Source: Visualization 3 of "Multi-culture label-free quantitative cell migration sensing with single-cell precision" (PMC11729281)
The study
The authors build a lensless holographic microscope with three identical channels sharing one laser (561 nm), to film several live cultures at once under the same conditions. They test it on mouse glial restricted progenitors (mGRPs) cultured with or without recombinant neuregulin-1.

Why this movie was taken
It is one of three cultures filmed in parallel (control, 10 ng/ml and 50 ng/ml neuregulin-1). This one, from camera 3, should be the 50 ng/ml culture. Cells were passaged into a glass-bottom dish before recording. No dye or fluorescent marker is used: grey level is reconstructed optical phase, displayed so that cells appear darker than the background. Each image is computed from five holograms taken at different camera distances. Single panel, large field; scale bar 200 µm. Sets were recorded every 5 min for 68.5 h; the printed clock runs from 00:00 to 68:20 h, and the file's distinct frames appear to be about 10 min apart.

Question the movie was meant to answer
How do the cells in this culture move and arrange themselves over time, for comparison with the two parallel cultures?

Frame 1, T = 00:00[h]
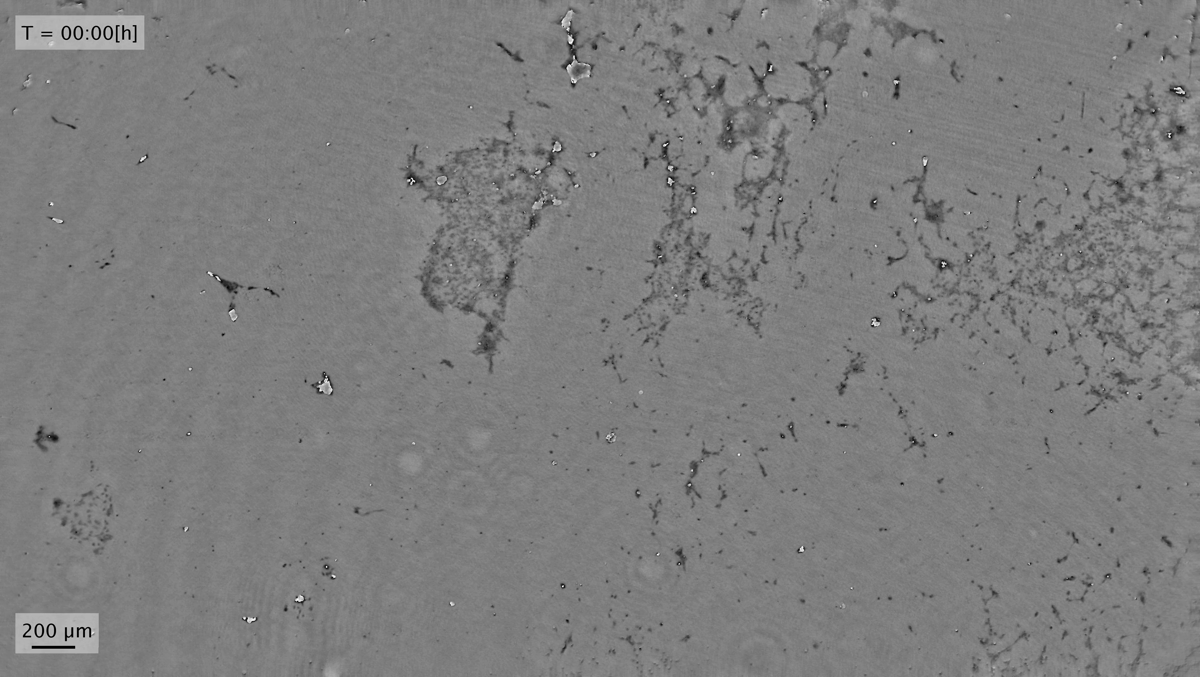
Glial restricted progenitors are precursors that can become astrocytes or oligodendrocytes. They crawl by extending actin-rich processes, gripping the substrate and pulling the cell body after them, while cell-cell adhesion can hold neighbours together as chains or sheets. Neuregulin-1, presumably at 50 ng/ml here, binds ErbB3 or ErbB4 receptors, often paired with ErbB2. In other glial-lineage cells this signals through PI3K-Akt and MAPK to support survival, division and motility. The movie asks whether these cells disperse, gather or fill open space over nearly three days; the effect of dose can only be judged against the parallel cultures.

At the start, the cells have attached very unevenly. One coherent island, roughly 0.7 by 1 mm, holds many small, dense spots, probably cell bodies or nuclei in a thin, spread layer, with thicker cell material along parts of its margin. Neighbouring groups form looser branching networks, and single cells, some elongated, lie scattered over largely open substrate. The patchiness probably reflects clumps carried over from passaging. Bright-cored objects are probably rounded cells or aggregates thick enough to wrap the phase, so brightness there need not mean death. One frame cannot show whether any group is spreading or contracting.

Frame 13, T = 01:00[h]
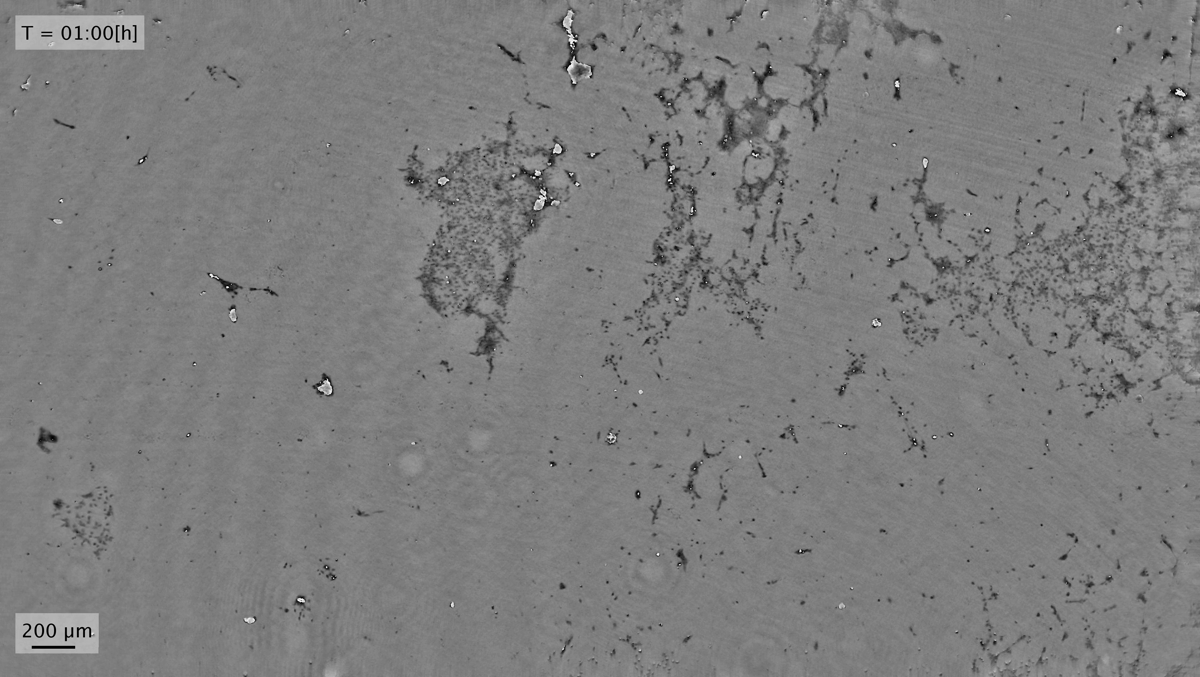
In this first hour the progenitors change shape more than position: the groups stay anchored while the cells within them appear to draw into more compact bodies. The island keeps almost the same outline, but its blurred texture resolves into discrete spots, and most of that change comes within the first 20 minutes. In the looser groups beside it, some streaky, process-like cells become more punctate over the same short time, and the small isolated patch shows a weaker version. Actomyosin pulling in thin processes, perhaps in response to handling and the move to the microscope, could do this by gathering mass over the nucleus. Because the sharpening is so quick and occurs in every group at once, settling focus is an equally likely contributor, so true retraction is unproven.

Several scattered cells lose their bright cores but stay in place as dark bodies, which supports the phase-wrapping reading over death. No group clearly advances into open substrate, and the gaps between neighbouring groups remain. Any migratory effect of neuregulin-1 on group spreading is not yet visible at this scale.

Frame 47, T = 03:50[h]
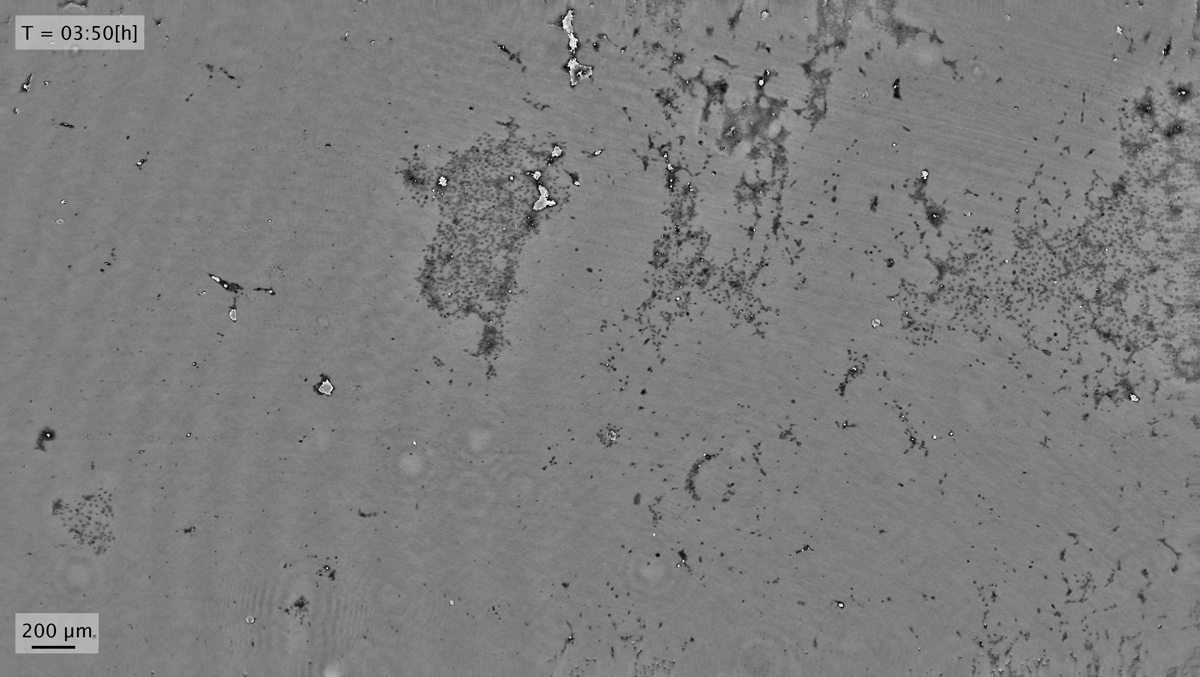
The progenitors now loosen from thick strands and clumps into separate cells, while each group holds its ground. Along the island's flank facing the network, the dense margin breaks into discrete bodies, and the network's branches become strings and patches of individual cells. A small bright-cored clump below the network opens into a rounded patch of separate bodies, as if piled cells were crawling outward and flattening. This probably reflects weakening cell-cell contacts as grip on the substrate strengthens. Neuregulin signalling could promote that, but so could ordinary recovery after passaging.

Cells also rearrange locally: a ring around a cell-free gap in the upper network breaks open. Its thin wall on the island-facing side gives way by about 2 h and leaves short stumps, while the opposite wall gathers into a denser patch; the gap itself stays mostly empty. Such local changes make focus alone a less complete explanation for the earlier sharpening. Dispersal is not universal, since bright, thick aggregates at the island's edge persist. The broad gap between island and network stays open, so loosening has not yet become long-range invasion.

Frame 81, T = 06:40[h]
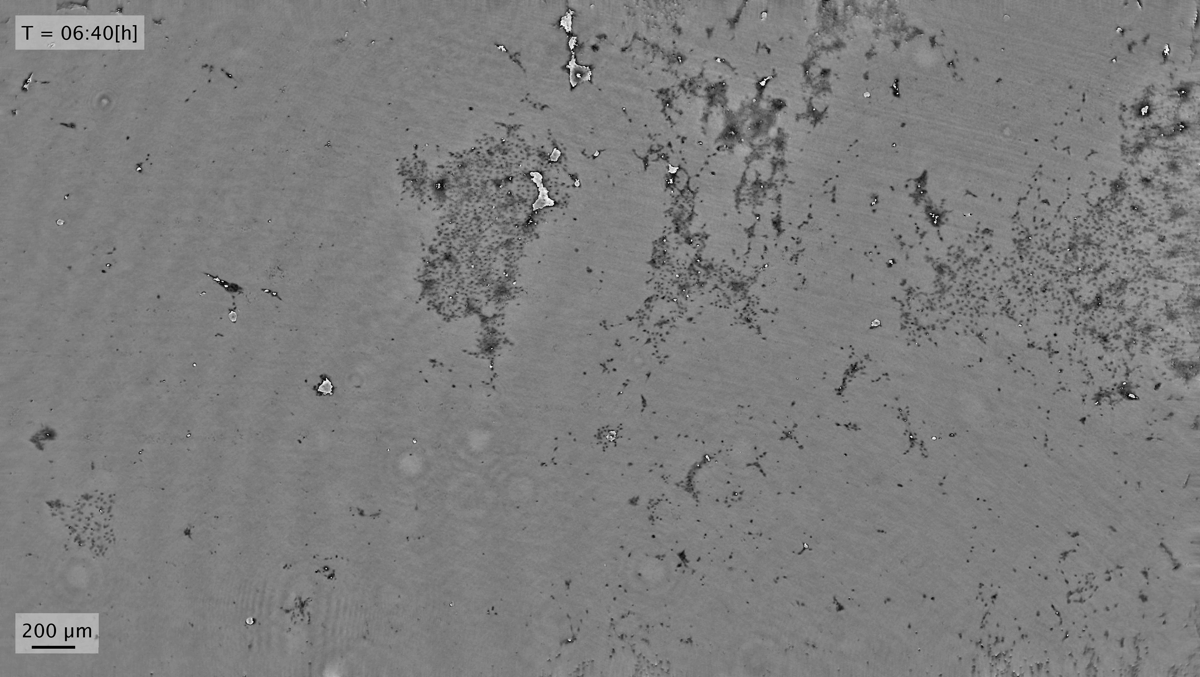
The progenitors now mix local gathering with continued spreading, so the earlier loosening is not one-way. At the island's edge facing the network, two neighbouring thick aggregates join into one elongated mass by about 5:20 and stay joined, probably held by cell-cell adhesion and drawn together by actomyosin tension. Inside the island and in the large cell field at the far side of the network, some evenly spaced cells give way to denser foci, suggesting that neighbours still pull on one another.

Elsewhere, piled cells keep flattening: the island's outer corner opposite the network opens into separate bodies, and a nearby bright-cored clump turns dark by the end, as expected if it thinned. Below the network, a compact body, possibly a single cell, lengthens at around 6 h, probably adopting a migratory shape.

The main group outlines and the island-network gap persist. Adhesion and motility therefore seem to be reorganising cells locally, with no neuregulin-specific effect yet distinguishable.

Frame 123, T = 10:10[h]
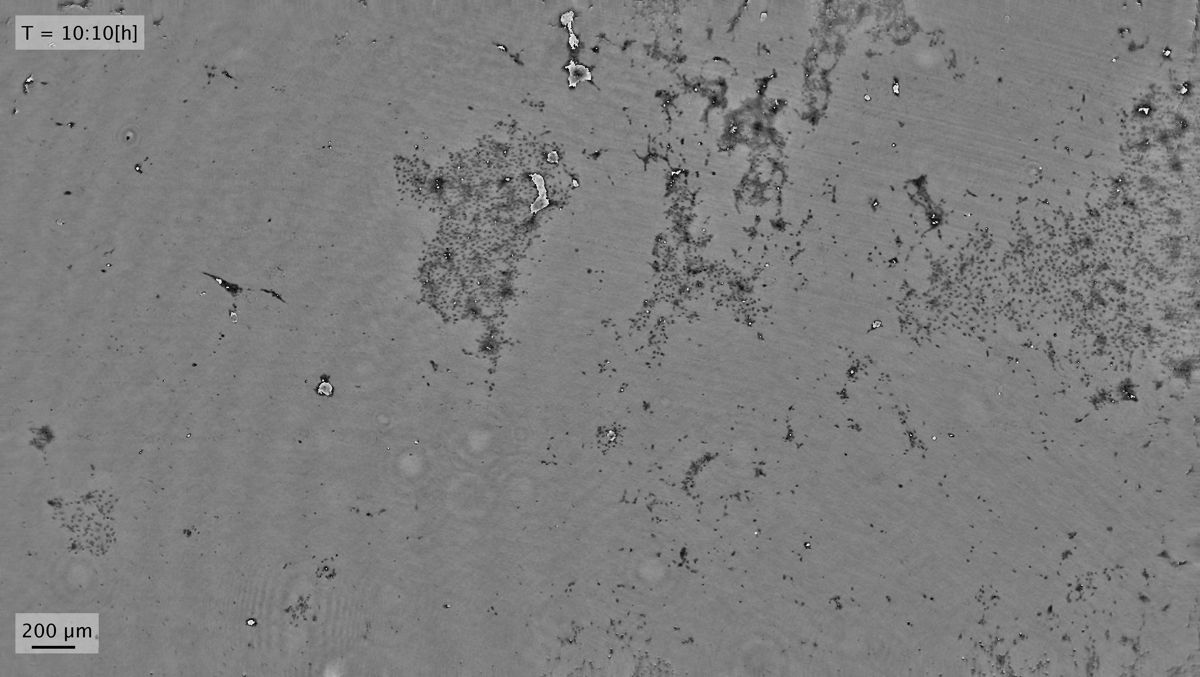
The progenitors are sorting into two states: cohesive, tension-bearing cords in the upper network, and separate, spread cells in the island and lower network. In the upper network, patchy material consolidates into thicker, sharper-edged strands around open gaps, as if strong cell-cell adhesion and actomyosin pulling were outcompeting grip on the substrate. This partly reverses the earlier loosening there. Local differences in cell density or attachment could explain why neighbouring regions behave differently, since all share the same medium.

Thick masses keep remodelling. The fused aggregate at the island's edge stays bright but narrows slightly, consistent with compaction. The bright clump atop the lower network's trunk shrinks to a small core by about 9:40, probably as it flattened. On the open substrate beyond the island, a small bright-cored body beside the long, spindle-shaped one becomes dark and elongated, suggesting spreading and polarisation.

The island's upper fringe loosens slightly, but its outline and the gap to the network persist, so motility still mostly rearranges neighbours.

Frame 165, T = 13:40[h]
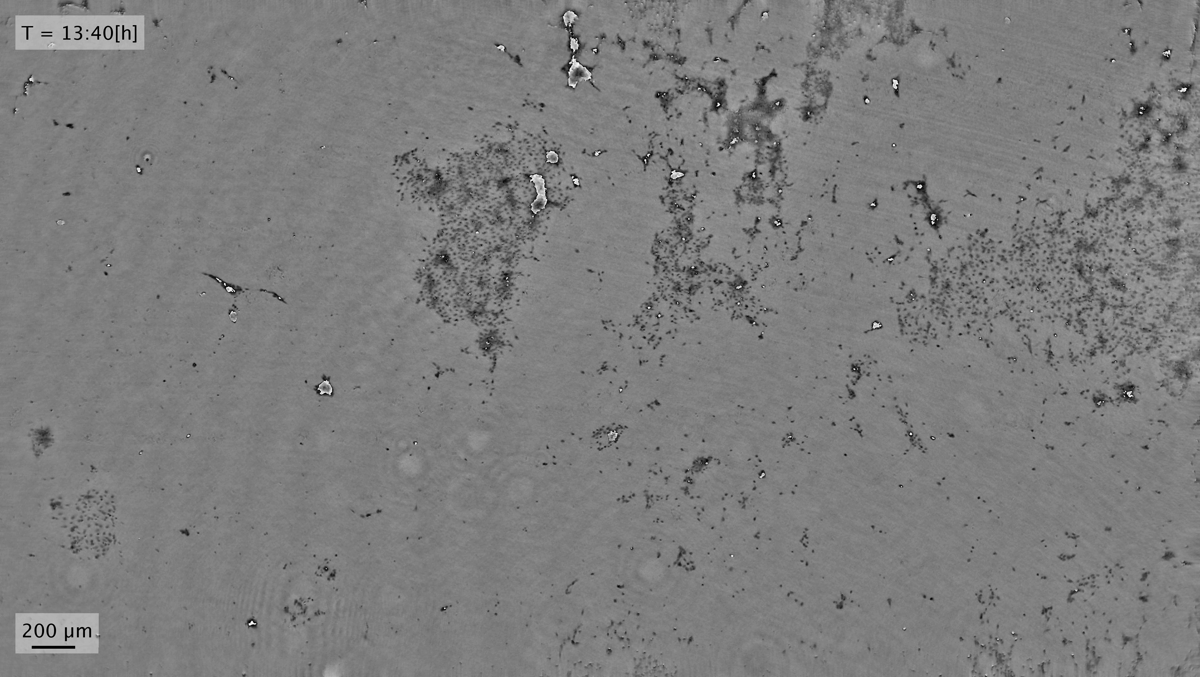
Contraction now gains ground in the upper network, where progenitors pull loose branches into fewer, denser masses. The open loops hanging from its lower end collapse: cells gather into a dark focus that gains a bright core by 13:40, above a loose mesh that still holds small gaps. Its main junction becomes more even, with individual cells harder to resolve. Actomyosin tension transmitted through cell-cell adhesions would explain this, with weakly anchored branches giving way first. Below the network, a curved row of cells likewise gathers into a compact cluster.

The clump atop the lower network's trunk regains a large bright core by about 13 h, so its earlier shrinkage was not lasting flattening; cells are probably piling up there again. The strand joining two foci between the network and the far cell field thins as both foci brighten, also consistent with retraction.

The island's internal foci darken modestly, but its outline and most separate cells persist. Substrate grip apparently still balances contraction there, and the gap to the network remains open.

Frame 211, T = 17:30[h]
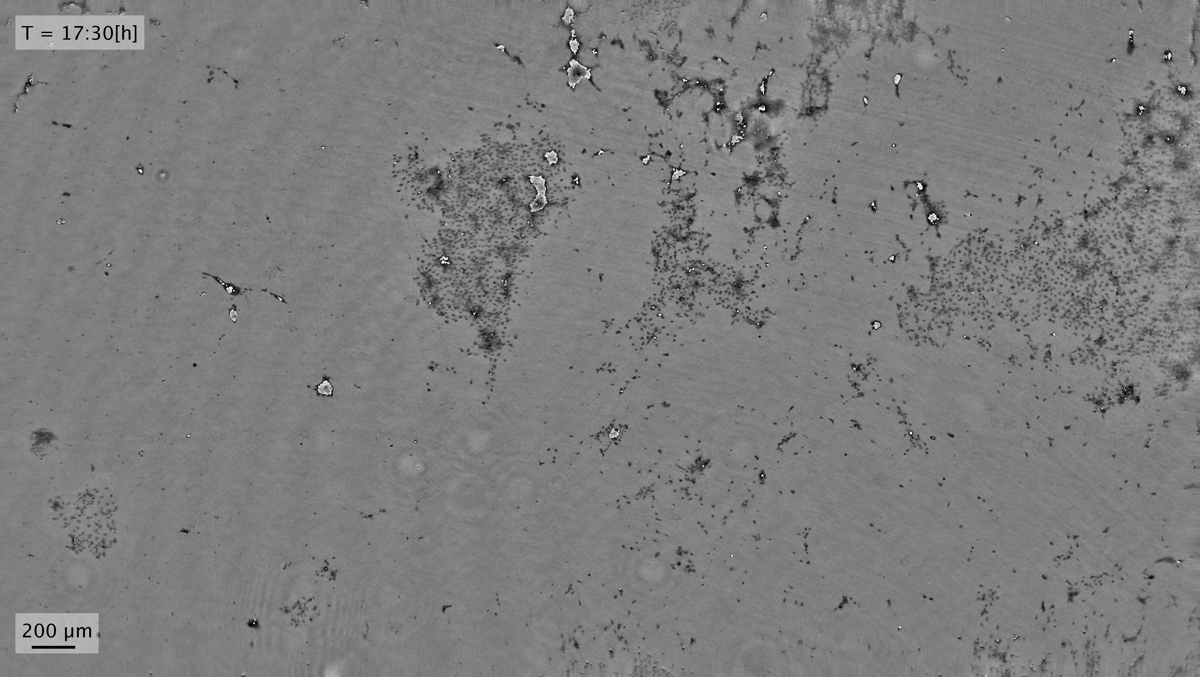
The progenitors' tension in the upper network now concentrates cells into local thick ridges instead of drawing the whole junction together. The broad, smooth mass at its main junction becomes uneven: a bright-cored ridge appears along its island-facing edge by about 15:00, lengthens around a clearer gap, and persists alongside other bright foci. Cells probably pulled material out of thinner parts into these ridges, since greater thickness would produce the wrapped phase; local detachment or rounding could contribute. Lower strands also become more clumped, so contraction is continuing but splitting the mass.

Inside the island, one dark focus gains a bright core by 14:20 and keeps it, suggesting that neighbours are piling up there. A second focus nearer the network brightens around 15:40 but is largely dark again at the end, so such thickening can be reversible.

Most surrounding cells stay separate and the island-network gap remains open. Substrate grip still appears to confine this gathering to local spots, without collective advance into free space.

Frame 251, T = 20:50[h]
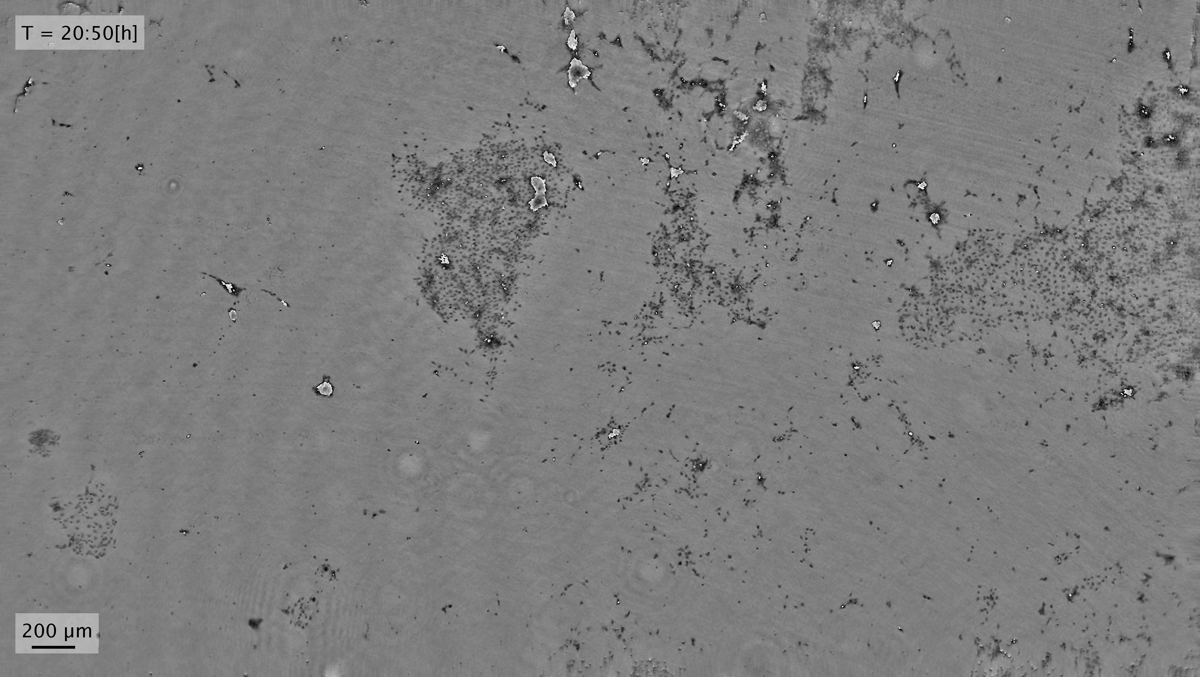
The progenitors continue gathering under tension, and the upper network's main junction sorts itself into separate thick bodies around a thinning sheet. By about 19:10 the ragged ridge has parted into a rounded body and an elongated spur, with another bright body on the opposite branch, while the sheet between them turns pale and mottled by 20:50. Cells are probably being drawn out of the sheet into these bodies, which are now thick enough to wrap the phase; the mottling suggests the sheet itself is starting to pile up, though partial detachment could look similar. The fused aggregate at the island's edge becomes smoother and more clearly two-lobed, as cohesion and cortical tension would produce, but its halves stay joined.

At the island's lower tip, a diffuse focus tightens and gains bright cores late in the interval, indicating local pile-up. Dense foci also sharpen in the upper part of the far cell field, while most of its cells stay separate.

Beside the upper network, a bright-cored body ends dark and elongated, probably a cell or small clump flattening and polarising. Neither the island nor the network visibly closes the gap between them, so rearrangement remains local.

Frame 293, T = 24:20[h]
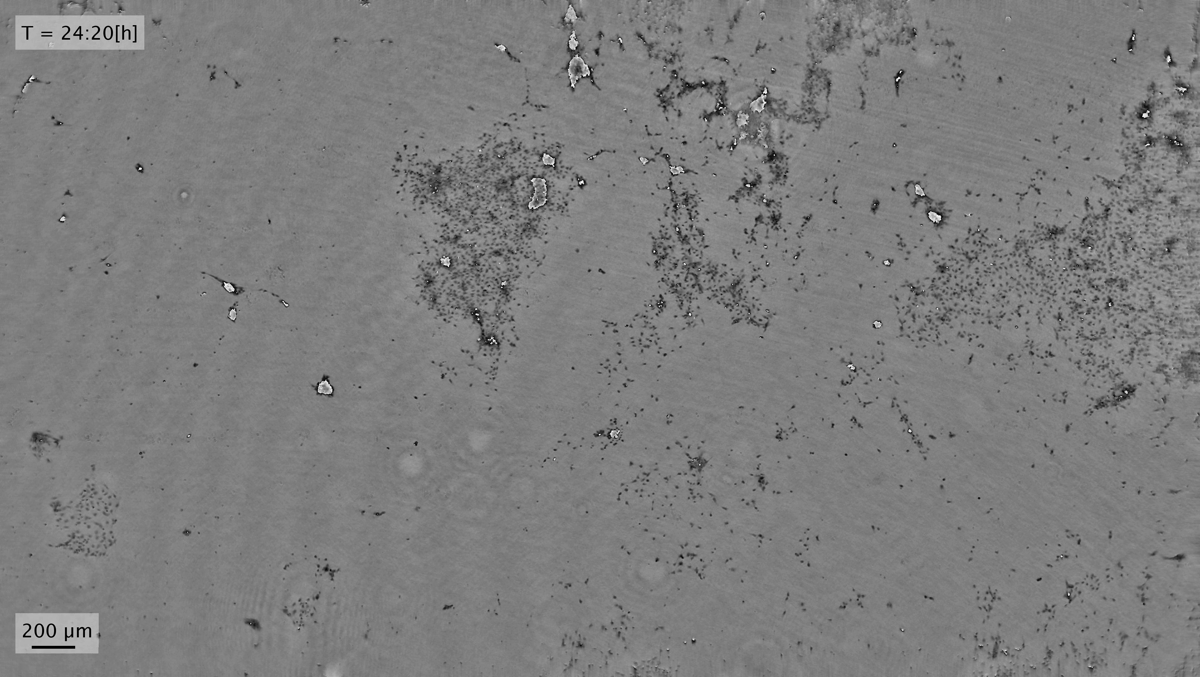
The progenitors' thickest masses now pull into smoother bodies while thinner groups disperse, so cohesion and motility are acting at once in different places. At the island's edge, the fused aggregate's waist shallows between about 22:40 and 24:20 at nearly constant projected area (about 8,500 µm²), leaving an elongated, smooth-sided body. Cells exchanging neighbours under cortical tension would do this, much as cohesive aggregates round up in other tissues. In the upper network, two neighbouring bodies join by about 22:40, the bright spur shrinks to a few specks by 22:00, and a further bright patch begins to gather within the sheet, probably under the same tension.

At the island's lower tip, a second focus just above the first gains bright cores, so cells are still piling up there.

Elsewhere cells separate: the fringe at the lower network's foot scatters into individual bodies, and a small cluster below the network does the same. A clump at the far field's lower edge loses most of its bright core, consistent with flattening. These cells move only short distances, and the island-network gap stays open.

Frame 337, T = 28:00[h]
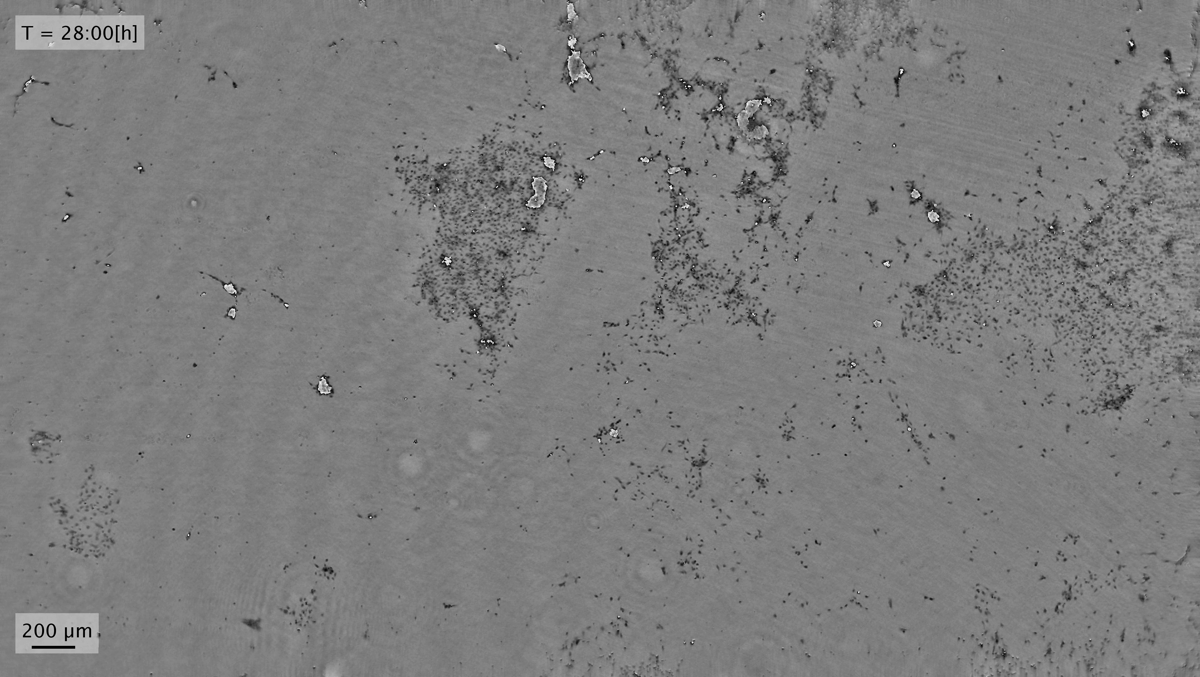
The progenitors in the upper network finish gathering their junction into three thick bodies, then join them. The last of these condenses from the thinning sheet by about 25:40; the two nearest bodies come into contact first, and by 28:00 all three form one curved mass. Cohesion and cortical tension probably drew material into each body before neighbouring bodies adhered, and the shrinking sheet between them may have pulled them together. The curve has not yet rounded up.

Thinner cords loosen meanwhile. The dark strand on the island-facing side of this junction breaks into smaller clumps and single cells, either by tension snapping weak links or by cells crawling out. A dense focus below the network opens into a looser group of separate cells, and the small dense patch near the isolated colony becomes more granular, as if flattening.

The island's fused aggregate regains an indentation, but the island and the gap beside it persist. Neuregulin's contribution remains indistinguishable here.

